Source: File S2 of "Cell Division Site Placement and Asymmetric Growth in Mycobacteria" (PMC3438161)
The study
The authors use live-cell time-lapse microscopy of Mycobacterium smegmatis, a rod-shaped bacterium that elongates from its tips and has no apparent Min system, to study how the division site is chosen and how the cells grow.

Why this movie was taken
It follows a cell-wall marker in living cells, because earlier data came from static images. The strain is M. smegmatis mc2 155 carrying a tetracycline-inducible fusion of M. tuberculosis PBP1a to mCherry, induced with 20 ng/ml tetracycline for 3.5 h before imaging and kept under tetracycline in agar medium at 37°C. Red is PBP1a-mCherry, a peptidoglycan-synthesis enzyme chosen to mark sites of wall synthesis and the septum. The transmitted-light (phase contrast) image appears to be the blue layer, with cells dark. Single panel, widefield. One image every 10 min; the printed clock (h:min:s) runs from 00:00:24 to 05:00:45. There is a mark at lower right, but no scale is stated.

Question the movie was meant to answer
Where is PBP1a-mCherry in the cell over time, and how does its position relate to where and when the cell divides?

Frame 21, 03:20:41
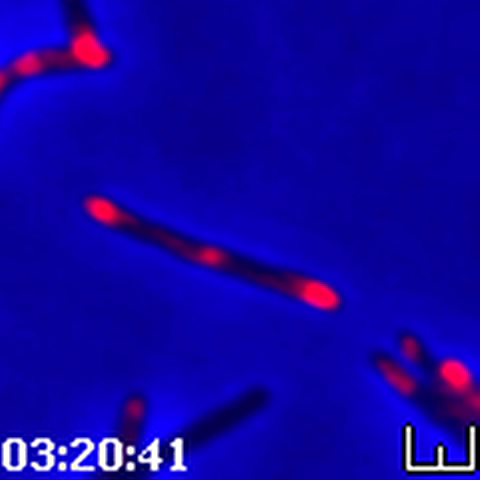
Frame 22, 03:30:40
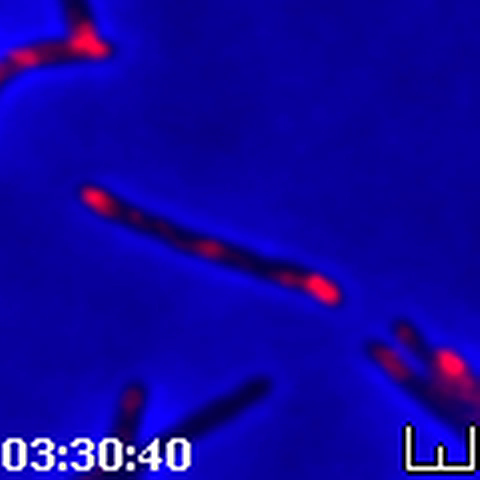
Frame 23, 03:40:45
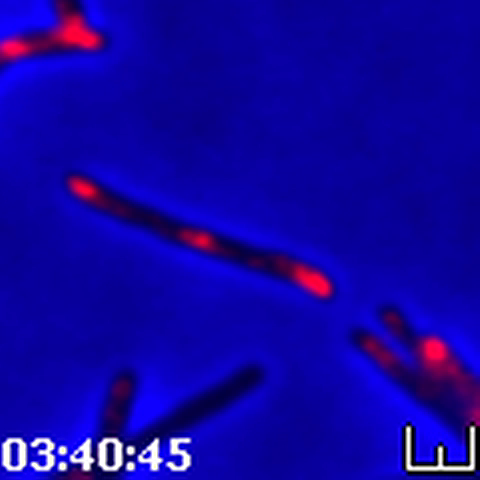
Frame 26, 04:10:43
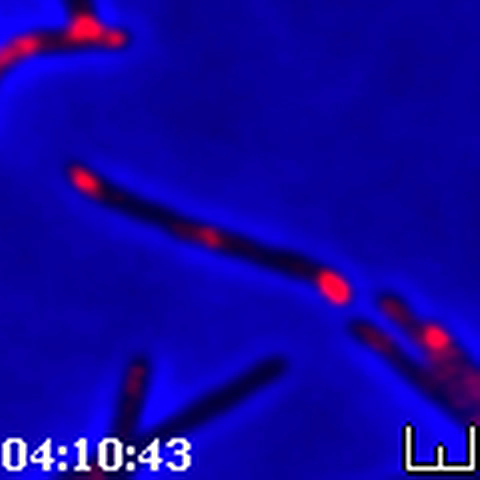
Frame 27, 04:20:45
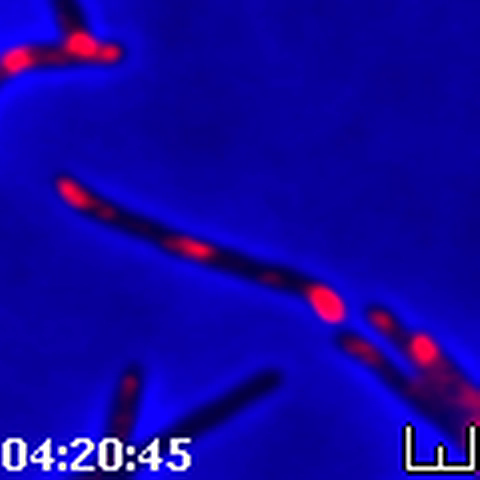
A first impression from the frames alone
PBP1a stays at midcell for about 100 min as an axial pool, with no visible band or constriction. Frames: a compact patch appears at 03:20 and remains within a few percent of halfway to 05:00. It repeatedly loosens and regathers (streaky at 04:50, tighter at 05:00), stays longer along the axis than across it, and both poles remain enriched. Knowledge: a septal synthase is usually expected as a narrow transverse band. Inference: there may be a long pre-septal stage in which wall-synthesis enzyme is captured around a marked site before a ring closes. Alternatively, excess fusion may stall septation. The cell grew about 1.9-fold without visibly dividing, which fits either.

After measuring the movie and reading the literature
Wall enzyme waits at midcell before division
In this one cell a wall-building enzyme gathers at the middle and stays there, stretched along the cell, for at least 100 minutes with no clear pinch; the authors already report an average-type wait of about 160 minutes and use this same cell in their figure.

Tests this claim needs and cannot have here come first: there is no ring, membrane or wall-synthesis marker, and no uninduced cell. Cause is therefore untested; what follows concerns position, shape and timing of an overexpressed fusion in four cells, one per movie.

Mycobacteria grow from their tips and build a septum inside the rod. In this cell a PBP1a patch appears at frame 21 (03:20) and stays at 0.48-0.51 of cell length to frame 31, while the cell grows 1.9-fold over the movie. It is longer along than across in 11 of 11 frames, about 26 by 16 px, well above the 9-10 px resolution of the movie. It lengthens from about 21 to 37 px (rho 0.79, p 0.004), not explained by focus. No clear pinch is visible, but widths of 0.86-0.95 at the spot leave room for a shallow furrow. The reported loosening and regathering is insecure.

The companion movies limit how much this means. A patch that persists long before separation is present in all three. A clearly axial patch is seen in S1 (25 of 28 frames) and S3 (21 of 25), but in only 5 of 16 frames of the short S4 cell. Two of the three go on to separate, after about 210 min (S1) and 120-140 min (S4); S3 has not clearly done so after about 260 min. So an absence of division at 100 min is unremarkable here. In S1 and S3 the patch becomes less axial with time, while in this cell it becomes more so, and I cannot say why.

The paper reports the main fact. Fig 3B is this cell with its spot starred at 03:20:41, and the legend gives 160 min from condensation to visible invagination in ten cells. The authors say they do not know when PBP1a arrives relative to FtsZ.

The first reader's two explanations, a pre-septal capture stage or a stall caused by the fusion, both remain possible. A persistent stall is disfavoured by S1 and S4, but slowed septation is not excluded: waits are longer than the roughly 90 min from ring to separation summarised later, and strong PonA1 overproduction disturbs growth. A finished septum flanked by two unresolved young poles also fits.

The finding is real but essentially in the source paper. What is left is an unreported measurement of patch length, axial in three of four cells, without a tested mechanism.

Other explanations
These overlap and are not exclusive.
1. Long pre-ring capture stage (first reader): about 0.25. For: axial patch in 3 of 4 cells, and S1 and S3 become less axial later. Against: nothing marks a ring; S4 is compact from the start (ratio 0.92-1.18 in frames 20-23). PBP1a timing relative to FtsZ is unknown to the authors.
2. Excess fusion slows septation: about 0.2. For: induced merodiploid; waits of about 120-260 min; S3 undivided; PonA1 overproduction under stronger induction inhibits growth; induction disturbs VanBODIPY pattern. Against: 2 of 3 companions separate; normal growth stated, data not shown; PBP1-RFP non-toxic in another study. Test needed: uninduced cells, not available.
3. Septum complete, enzyme on two young poles: about 0.2. For: single septal Wag31 focus resolves into two by 3D-SIM; frame 29 has two sub-peaks 8.5 px apart. Against: that is below the 9-10 px resolution and seen in 1 of 11 frames, with a trivial double maximum in frame 27.
4. Artefact of focus or saturation: under 0.05 for persistence and shape; likely for some of the flicker.

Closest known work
Nearest: PMC3438161 (source, opened in full): same cell, onset and delay. What is left as new is only the patch's axial dimension.
PMC5596344 (opened, passages): open-ring septum by 3D-SIM; septal Wag31-mCherry single, resolving into two; summarises about 90 min from FtsZ ring to separation. Different markers.
PMC2912383 (opened, passages): M. tuberculosis PBP1-RFP at poles and septa of M. smegmatis, absent at narrow septa, present at larger ones; static.
PMC4483258 (opened, passages): PonA1-RFP polar and midcell; overproduction effects; no midcell time course in passages read.
PMC4016276 (opened, passages): FAS-II enzymes and MmpL3 at the septum site before division; other proteins.
PMC6978421 (opened, passages): cites abrupt separation by hydrolysis and septal stress.
PMC10928101 (opened, passages): PonA1 inhibits septal hydrolases; no time course seen.

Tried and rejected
Dropped on recheck: 'signal turns crosswise only at separation'. S4 was already slightly crosswise at frame 21 (ratio 0.92), and S1 never crossed 1 with the flank-based axis (down to 1.12). S4 at separation does (0.80-0.92, frames 33-35).
Lengthening as a rule: main rho 0.78 and 0.79; S1 0.22 (p 0.25) by FWHM but 0.46 (p 0.013) by half-maximum region, with saturation in late frames; S3 -0.30 and -0.20; S4 0.24 and 0.25, none significant. Not a repeated trend.
Notch search: no clear notch in the main movie, but 11 of 11 widths are below 1. S4 widths are 0.76-0.97 over frames 22-31, mixed with its bend, so S4 cannot be called notch-free.
Stable split into two: not found. Focus as cause of lengthening: no correlation. S4's ratio in frames 24-25 (about 2.0) merges with a neighbouring spot; FWHM there gives 26.5-29 px.
Failed traces not used: frame 31 in a check, frame 29 in a check. Searches found no open paper with this shape time course; weak evidence of absence.

